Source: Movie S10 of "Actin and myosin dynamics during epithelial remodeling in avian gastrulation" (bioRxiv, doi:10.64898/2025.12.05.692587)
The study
The authors made transgenic quail lines that report actin and myosin, and film cultured embryos to follow both in epithelial cells before and during gastrulation, when epiblast cells at the primitive streak leave the surface layer to form mesoderm and endoderm.

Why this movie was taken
It follows cells in depth, along the apical-to-basal axis, in the primitive streak region of a live stage HH 3 embryo. All cells carry Myosin-tdTomato (magenta, myosin light chain); scattered cells were electroporated with eGFP, which fills the cytoplasm (green). No drug is mentioned. Top panel: merged maximum projection seen from the dorsal side. Below are three xz optical slices: merge, myosin, and GFP. The white arrowhead marks the cell to follow at movie onset. The apical side is probably at the top of the slices, but the available legend does not say so. The clock (h:min:s) runs from 00:00:00 to 01:18:28; the frame interval is not given in the available text. Scale bar 5 µm in the top panel; the lower bar is unlabelled.

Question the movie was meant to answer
How do the marked cell's shape, position and myosin signal change over time, in surface view and in depth?

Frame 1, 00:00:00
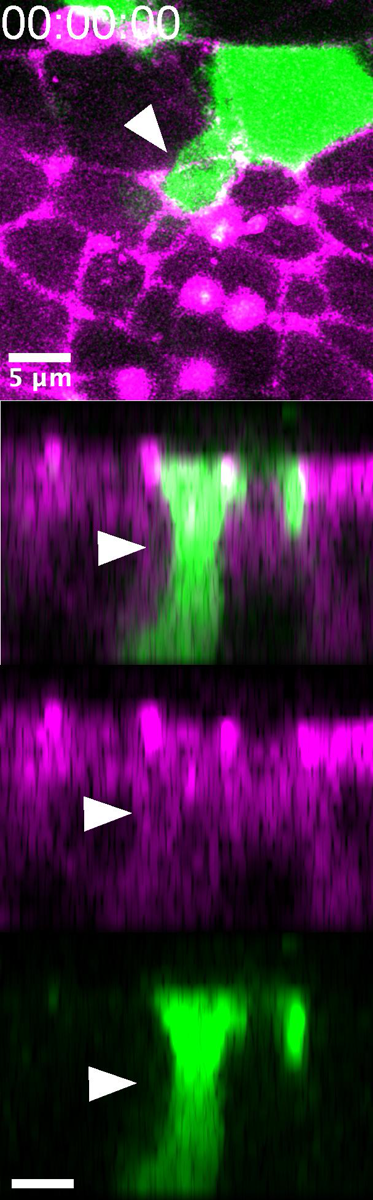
The primitive-streak epiblast is a single-layered, pseudostratified epithelium of tall cells held together by apical junctions, with a basement membrane beneath. To become mesoderm or endoderm, cells must leave this sheet. In chick, ingressing cells contract apically into a bottle shape and send out basal protrusions, but the control of that contraction is poorly known (PMC7511600); in mouse, apices shrink in pulses as junctions enriched in actomyosin shorten one after another (PMC10171865). Here, Myosin-tdTomato reports where the contractile motor accumulates, while scattered cytoplasmic eGFP shows one cell's full outline, so apical shrinkage can be matched with what happens at depth.

At the start, the marked cell is still integrated in the epithelium. Its eGFP reaches the probable apical surface, where the cell is broader than along the neck below, and its body runs down and bends sideways at the bottom of the slice. Myosin is concentrated in two spots flanking the apex, probably the junctional belt cut in cross-section, with much weaker signal along its sides. From the surface, myosin outlines a mesh of very unequal apices; the marked one is far smaller than its large eGFP-positive neighbour. Constriction may therefore have begun, but one frame cannot show this. The bright round myosin bodies nearby could be rounded cells, blebs or fragments.

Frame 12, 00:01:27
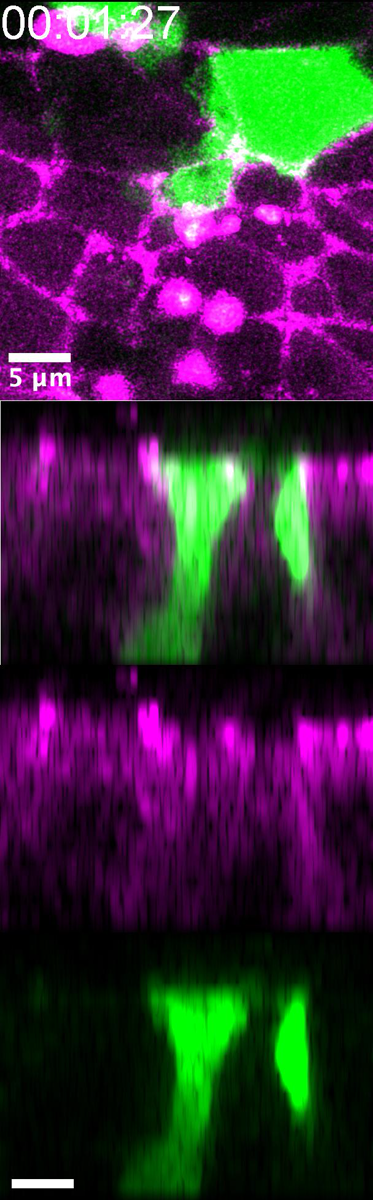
The marked cell stays in the epithelium over these 87 seconds, with no clear apical constriction or descent. In depth, its eGFP-filled apex still reaches the surface at about the same width, tapering to a thin neck and the same sideways-bent lower body. Myosin still flanks the apex, but the spot on the side facing the bright neighbour is dimmer. That could be the turnover or pulsing of contractile myosin known from other constricting epithelia, or a slight shift of the slice; one interval cannot separate them. The neighbouring eGFP profile is now thicker and deeper, probably because more of that cell has entered the slice plane.

The clearest movement is in the bright myosin-rich bodies: most slide about 2 µm the same way, past junctions that barely move. They are therefore probably not anchored in the junctional network. Loose cells or fragments lying on the apical surface fit best, and the slice does show a little myosin signal above the sheet.

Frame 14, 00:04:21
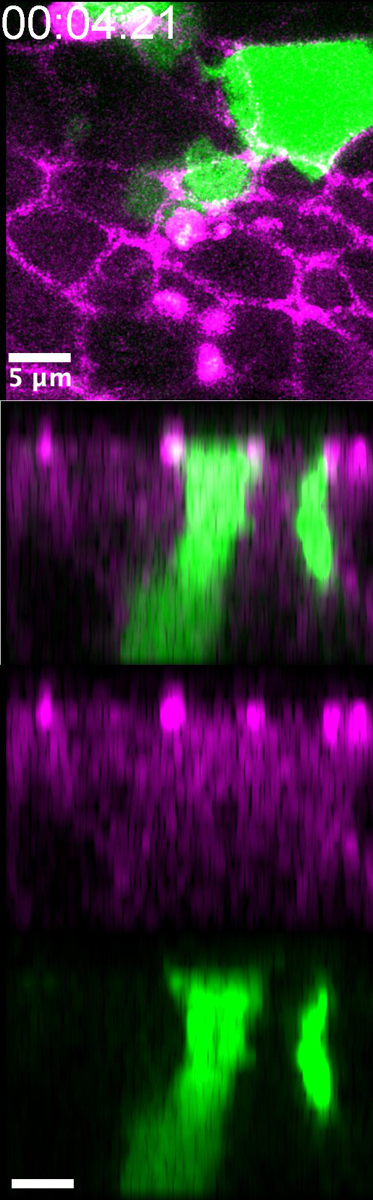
The marked cell still has not constricted its apex: the two junctional myosin spots flanking it stay about 7 µm apart. The far spot, dim before, brightened and then became smaller again. That suits fluctuating junctional myosin, but a drifting slice would do the same.

What changes is the cell below its apex. The funnel with a narrow neck becomes a thicker, more even column, most clearly by the end of the interval. Cytoplasm, perhaps with the nucleus, may be shifting along the cell, as in other pseudostratified epithelia, although a slice passing through a wider part of the neck could look similar. The apex and large neighbour shift together by about 1.5 µm while the deep end barely moves, so the cell leans further. From the surface, more of its deeper eGFP-filled body now shows beside the apex, under neighbouring cells.

Most of the myosin-rich bodies drift opposite to the junctions and some fade, supporting loose material rather than junctional structures. One moves roughly with the sheet, so they may not all be alike.

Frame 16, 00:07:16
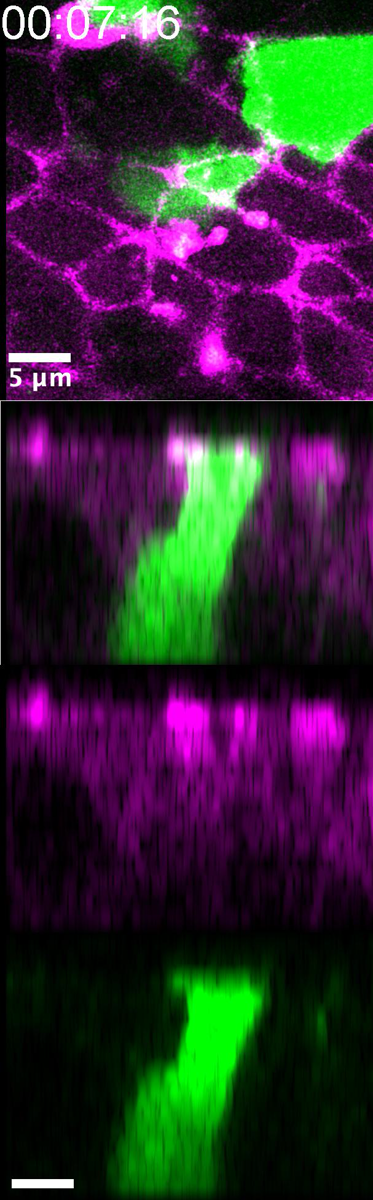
The marked cell's apex is now starting to narrow, mostly along one axis. From the surface, it goes from about 4 to 3 µm across while keeping its 5-6 µm length, mainly in the second half of the interval. Myosin now outlines it more strongly and concentrates at one vertex, as expected if junctional actomyosin is pulling its borders inward. The cells on that side move about 1 µm toward it, however, so tissue motion may also be squeezing it. In depth, its apex narrows only slightly, from about 7 to 6 µm, because the slice runs roughly along the long axis; the apex also slides sideways, so the slice now cuts closer to one edge.

The cell's deeper part gains a broad, brighter shoulder, and more of its body shows under its neighbours from above. Its contents may be moving basally, although the plane of section also matters: the large neighbour almost vanished from the slice as its corner moved about 1-1.5 µm away. The flanking myosin changes in the slice therefore cannot be read as pulses. The cell has not left the sheet.

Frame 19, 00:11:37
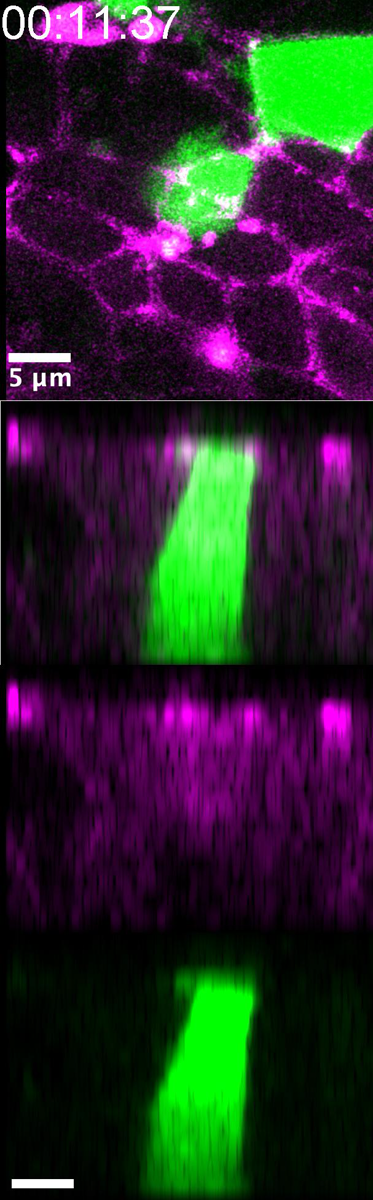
The marked cell straightens: its deeper body swings beneath a nearly stationary apex, reversing the lean seen earlier. In depth, its lowest visible part moves about 2.5 µm steadily over the interval, and the shoulder smooths into an upright column that widens basally. The surface view shows the eGFP-filled body shifting similarly from beside the apex to beneath and around it, so this is not only a changed slice. Forces within the cell or pressure from crowded neighbours could do this. Strong eGFP also extends deeper, consistent with contents moving basally, though slice position may contribute.

The apex does not keep narrowing. Bounded by its myosin outline, it stays about 6 µm long and widens again from about 3 to nearly 4 µm, so the earlier narrowing now looks like a temporary shape change rather than the start of sustained constriction. The eGFP patch just across one of its myosin borders is a separate compartment, probably the cell's deeper body seen through a small neighbouring apex. Myosin still flanks the apex in depth, but one side's large spot breaks into smaller, dimmer ones in the last step, perhaps through junctional reorganization or slice movement. The cell remains anchored apically; ingression is not yet visible.

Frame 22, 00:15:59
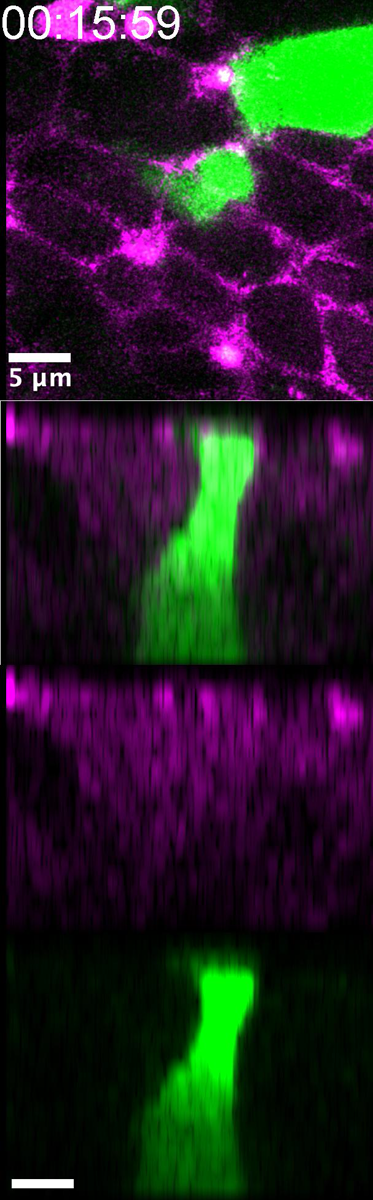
The marked cell develops a neck again. Over about four minutes the column below its apex thins progressively, from 6-7 µm to 4-5 µm at 6-8 µm below the junctions, while the broad, now dimmer lower body begins as a shoulder further down. Cytoplasm or the nucleus may be moving basally, but the weaker deep eGFP does not establish this, and a changed slice could contribute. The apex stays about 4-5 µm wide in depth and still reaches the surface, so the cell has not ingressed.

From the surface, the myosin border between the apex and the part of the body lying under a neighbour stays sharp until the last step, then largely disappears as myosin beside the apex weakens. That junction may have lost its myosin, but myosin dims elsewhere too in the same step, as the sheet rises by about 1 µm, so disassembly is not shown.

Meanwhile, myosin accumulates at a corner of the large neighbour, whose straight edge becomes rounded and advances about 2 µm, possibly pulled by local tension.

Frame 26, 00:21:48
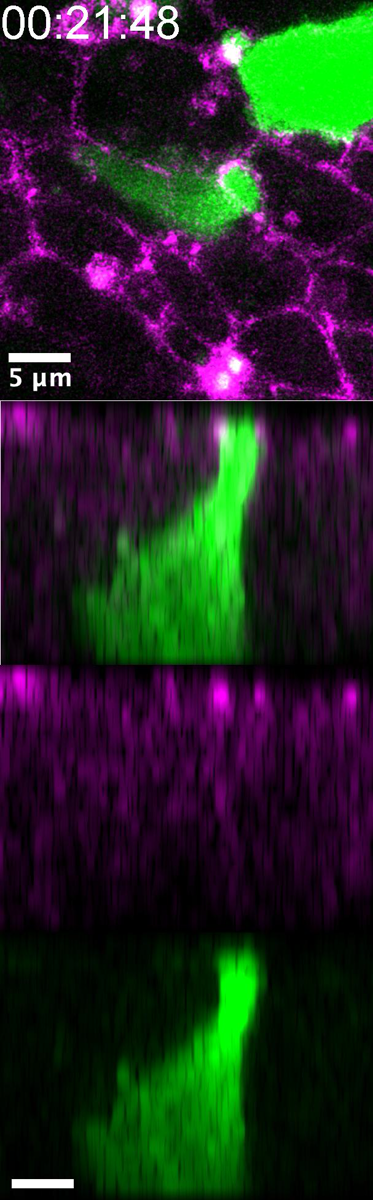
The marked cell is now taking on a bottle shape, with the apex shrinking as the body widens below. From the surface, the myosin-bounded apex roughly halves in area, from about 18 µm² at 00:17:26 to 9 µm². In depth, its eGFP-filled apex narrows gradually from about 4 to 3 µm, while the body spreads to one side, from about 7 to 12 µm across at 12 µm below the junctions. This spread is essentially complete by 00:18:53, before most of the apical shrinkage. The sheet rises about 1.5 µm and exposes slightly deeper levels, but the widening holds at a matched depth below the junctions. From above, a broad eGFP tail extends beneath neighbouring apices.

Late in the interval, myosin concentrates around the small apex and forms a bright spot at its edge in the slice. This supports actomyosin constriction, probably with cytoplasm or the nucleus moving basally. Because the body spreads before the myosin spot peaks, basal forces may contribute too; in chick, ingressing cells are known to put out basal protrusions (PMC7511600). The apex still reaches the surface, so the cell has not ingressed.

A myosin line again separates the apex from the underlying body, so its earlier loss was probably dimming as the sheet shifted in depth, not disassembly.

One myosin-rich body enlarges and shows two cores where eGFP and myosin overlap, possibly debris from an electroporated cell.

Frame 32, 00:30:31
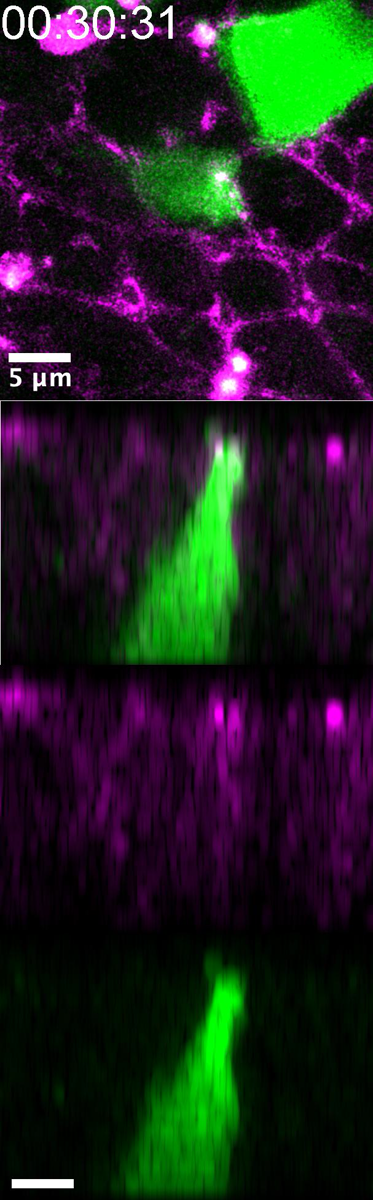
The marked cell goes on closing its apex, now more convincingly, but along one axis first. In depth, the two myosin spots flanking it come together from about 3 to 1.5 µm apart, merging into one strong patch around 00:27:36. From above, its open eGFP-filled apex collapses, after a brief broadening of the eGFP, into a slit: a narrow myosin-rich line about 5 µm long with a bright focus at one end. Junctional myosin is probably drawing the long sides together; in mouse, junctions of an ingressing cell likewise shrink at different times (PMC10171865). The apex sits about 1.5 µm lower, but a neighbouring junctional spot sinks similarly, so this is sheet or sample movement rather than detachment.

Below, the earlier sideways spread partly reverses. At 12 µm below the junctions the body narrows from about 9 to 5 µm by 00:26:09, then recovers to about 7 µm, and the tail shortens from above. The deepest visible part narrows too, but some of that comes from the sinking sheet, which puts a shallower level of the cell at the bottom of the slice. The neck is thinnest mid-interval, then the cell becomes a smooth wedge. The bottle shape is therefore not a one-way progression; cytoplasm may be redistributing or moving below the imaged depth.

An unlabelled neighbour's apex also shrinks, from about 3–4 to 2–3 µm, inside a sharpening myosin ring, suggesting that constriction is not confined to the marked cell.

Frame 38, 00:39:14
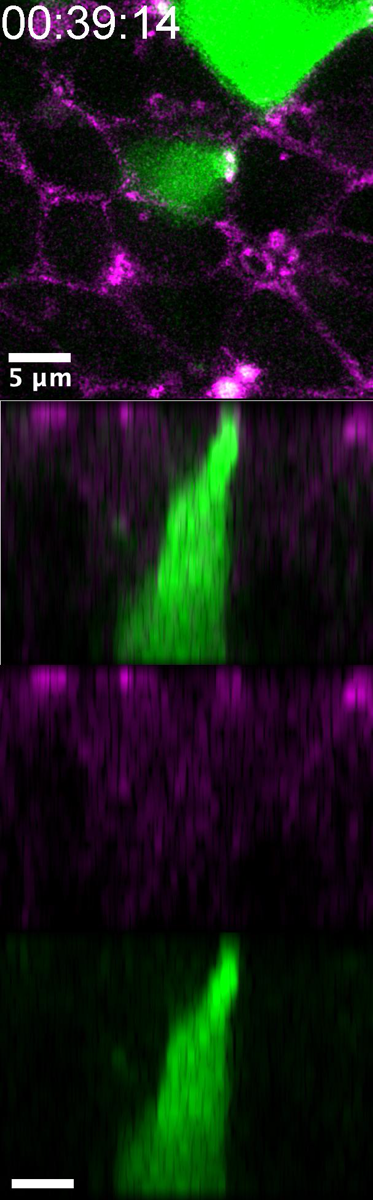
The marked cell continues to close its apex, now by shortening the slit. From above, the myosin-rich line marking its apex stays about 5 µm long until 00:33:25, then shortens to about 4 µm and to 3 µm by 00:36:20, condensing into two adjacent spots that then hold. Junctional actomyosin is probably compacting what remains of the apex. In depth, a thin neck above a broad body persists. The sheet rises about 2 µm, so deeper levels come into view, yet the deepest visible width stays near 8–10 µm and the body at a matched depth below the junctions does not widen; no clear further basal transfer appears. The myosin spot nearly leaves the slice at the end yet stays bright from above: the apex has moved sideways, just off the plane of the slice, so this is not disassembly. The cell remains attached apically.

Constriction is stronger in an unlabelled neighbour: its apex shrinks from about 5 to 2 µm, fastest around 00:34–00:37, while myosin thickens into rim clumps, possibly blebs or folded membrane. The previously noted small apex also closes to a cluster, while large apices nearby stay open. Constriction is thus cell-by-cell, not uniform; in mouse too, cells ingress asynchronously and about half do so singly (PMC10171865).

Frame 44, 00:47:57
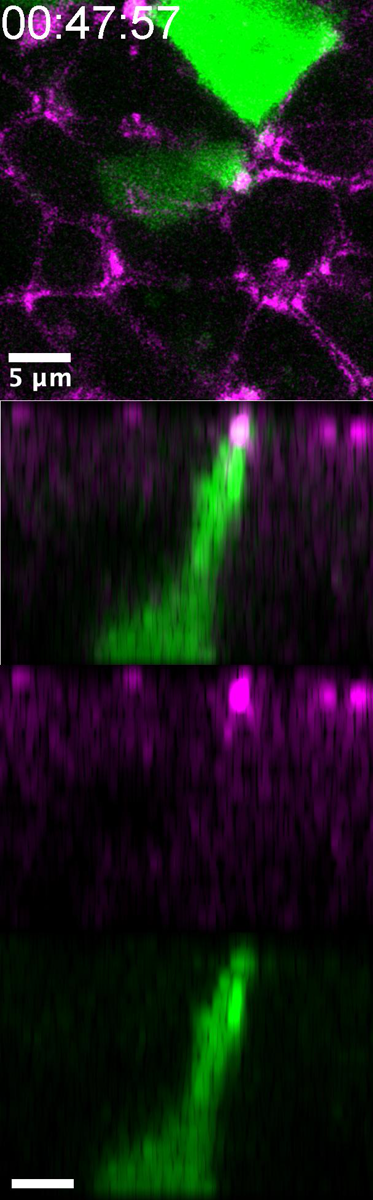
The marked cell is now clearly bottle-shaped, with its body joined to a tiny apex by a long, thin neck. In depth, the neck thins and lengthens through the interval: at mid-depth the cell goes from about 5 to 2.5 µm wide, while its deepest visible part stays near 9–10 µm and extends sideways like a foot. Cytoplasm, and perhaps the nucleus, is probably leaving the neck. It may be moving below the imaged depth, because the visible base does not swell.

At the tip, one compact myosin cap re-enters the slice by 00:42:08 and persists, supporting the view that its earlier loss was not disassembly. The cap later sinks about 1 µm, but neighbouring junctions sink too, and eGFP still reaches it. The cell therefore remains attached, probably by a junctional remnant.

The constricting unlabelled neighbour loses its remaining open apex around 00:42–00:45; its myosin clumps condense into a focus where junctions converge. Myosin also strengthens along borders meeting the marked apex, suggesting local tension, although the sheet's shift in depth may contribute.

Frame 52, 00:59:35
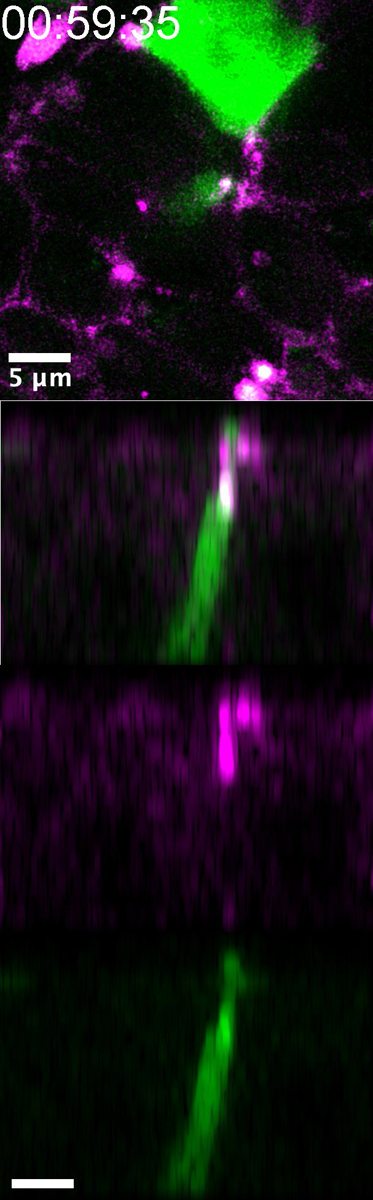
The marked cell now appears to be withdrawing from the surface, leaving a thin apical tether. In depth, the top of its thick eGFP-filled neck comes to lie about 4 µm lower, whereas neighbouring junctional myosin sinks only about 1.5 µm, so sheet movement alone does not explain the drop. A thin eGFP strand still runs up to junctional level and ends in a small rounded knob, which late in the interval sits about 1.3 µm above the junctions, so detachment is not shown.

Myosin extends down this strand intermittently, then forms a strong patch about 4 µm below the junctions at the end. From above, the cell's myosin focus persists throughout but separates from the adjacent vertex late. Contractile myosin may be retracting the tip as junctional remnants loosen; the intermittency fits a thin structure drifting in and out of the slice, since myosin fills the slice when the focus lies on its plane.

At a matched 14 µm below the junctions the cell thins from about 5 to 3 µm, and the tail shortens from above, consistent with the body moving below the imaged depth. The deepest visible width falls more, from about 9 to 3.5 µm, but the sinking sheet exaggerates this by putting a shallower level at the bottom of the slice. Junctional myosin fades elsewhere too, so depth shift or bleaching may contribute.

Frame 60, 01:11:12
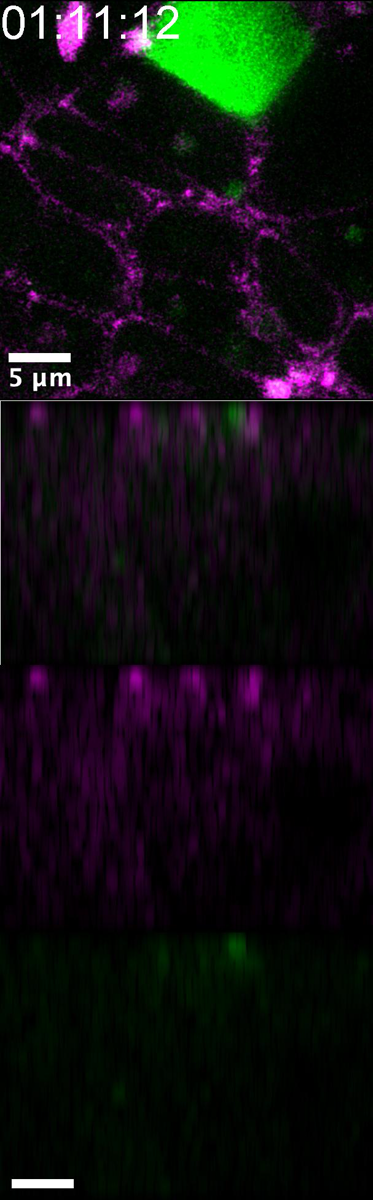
The marked cell now detaches from the surface and drops out of the imaged depth, completing its apical exit. First, myosin condenses into one patch capping the retreating tip about 4 µm below the junctions, with only a faint eGFP strand above. At 01:02:29 a gap opens in the slice and the blunted tip lies about 6 µm below the junctions; from above, two myosin foci still mark the cell, but by 01:03:56 they have gone. The tip holds there until about 01:05:24, then drops roughly 7 µm in the next step and is gone by 01:09:45. The junctions meanwhile rise about 3 µm over the interval, so sheet sinking cannot explain this, and eGFP also fades from above, which argues against a missed slice.

The tip's myosin probably retracted it until the tether broke, after which tension relaxed and myosin dispersed. A round eGFP dot about 1.6 µm wide with little myosin is first resolved at 01:03:56, about 1.3 µm above the junctions and close to where the tether's knob had been. It may be a pinched-off apical remnant, as in chick spinal cord, where delaminating neurons shed their apical tip by actomyosin-dependent abscission (PMC5653239), though debris is possible. Junctional myosin brightens at the exit site transiently, and neighbours now meet without a visible hole, suggesting they sealed the site. The large eGFP-filled neighbour stays in the sheet.

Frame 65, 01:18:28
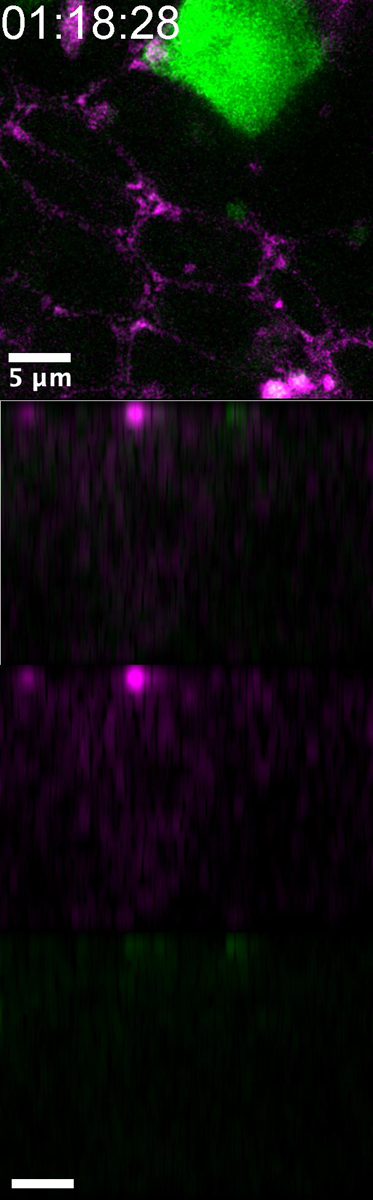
The marked cell does not return. No eGFP-filled tip or neck reappears at any depth over these seven minutes, even as the sheet moves about 1-2 µm through the fixed slice, which strengthens the case that it left rather than slipped out of plane. Its fate below the imaged depth remains unseen.

The remaining cells keep rearranging at the surface. No hole opens at the former exit site; myosin along the border running from there to the large neighbour's corner fades to one spot, while it gathers into clumps at nearby vertices. Junctions may be redistributing tension after the exit, although focal shift could dim that border. The slice's myosin spots merge, split, vanish and return as one bright spot, probably because moving vertices cross the plane, so they are not evidence of pulses.

The eGFP dot persists, moving roughly with the sheet and dimming in the slice. Similar dots elsewhere leave debris as likely as an apical remnant. The large neighbour remains in the sheet.

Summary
Primitive-streak epiblast cells leave an epithelium held together by apical junctions. Contractile myosin can shrink a cell's apex while its contents shift basally, until the cell detaches and neighbours close over it. Here, one eGFP-filled cell did this over about 70 minutes. Until about 00:16 its apex only fluctuated in shape, and its body leaned, straightened and formed a neck. Its body then spread sideways by 00:18:53, and by 00:21:48 the apex had halved in area, giving a bottle shape with a 3 µm apex ringed by myosin. The apex closed along one axis first: the flanking myosin spots converged into a slit about 5 µm long by 00:30:31, which shortened to about 3 µm by 00:36:20. By 00:47:57 a compact myosin cap topped a long, thin neck. Between 00:47:57 and 00:59:35 the neck top sank more than neighbouring junctions, leaving a thin strand. A gap opened at 01:02:29, the myosin patch was gone by 01:03:56, and the tip dropped after 01:05:24 and left the imaged depth by 01:09:45. No hole remained, and the large eGFP neighbour stayed in the sheet. The cell's basal exit and fate were not seen.

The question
The movie answers this clearly for apical exit, but only partly for the whole ingression. The cell changes from a broad-topped column (00:00:00, 00:07:16) to a bottle (00:21:48), then to a thin-necked cell with a basal foot (00:47:57), and is absent at 01:18:28. Its myosin goes from two junctional spots to a slit and then one apical cap, then to a patch on the retreating tip that disappears before the final drop. Position changes late: the cell stays attached for about 48 minutes, then withdraws. The basal end lies below the imaged volume. The sheet rises and sinks by up to about 5 µm and the slice stays in one plane, so changes in the deepest visible width and brief losses of the myosin spot are partly sampling; myosin also dims steadily across the whole field, which limits intensity comparisons. One unperturbed cell cannot show that myosin drives exit.

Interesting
1. The cell body spread sideways from about 7 to 12 µm at a matched depth by 00:18:53, before most of the apical shrinkage and before apical myosin peaked, then narrowed. Basal protrusion, known in ingressing chick cells (PMC7511600), or nuclear movement may help exit independently of apical pull. Confidence is moderate for the order of events and low for the cause, because the base and nucleus are not seen. Deeper imaging with nuclear and membrane markers, plus local myosin inhibition, would test this.

2. Unlabelled neighbours closed their apices around 00:22–00:45 while adjacent large apices stayed open. Individual cells may be committing to exit, as in mouse, where ingression is asynchronous (PMC10171865), perhaps influenced by neighbours' tension. Confidence is high for the uneven closure, low for the cause. Tracking many cells, with laser cuts of shared junctions, would test this.

3. A thin strand with a rounded knob linked the retreating tip to the surface, and an eGFP dot about 1.6 µm wide was left near the knob's position, slightly above the junctions. The cell may retract a tether and pinch off an apical remnant, as delaminating neurons do in chick spinal cord (PMC5653239), instead of fully dismantling its junctions first. Confidence is moderate for the tether and low for the remnant, since debris looks similar. Faster imaging with membrane and ZO-1 or cadherin reporters would test this.

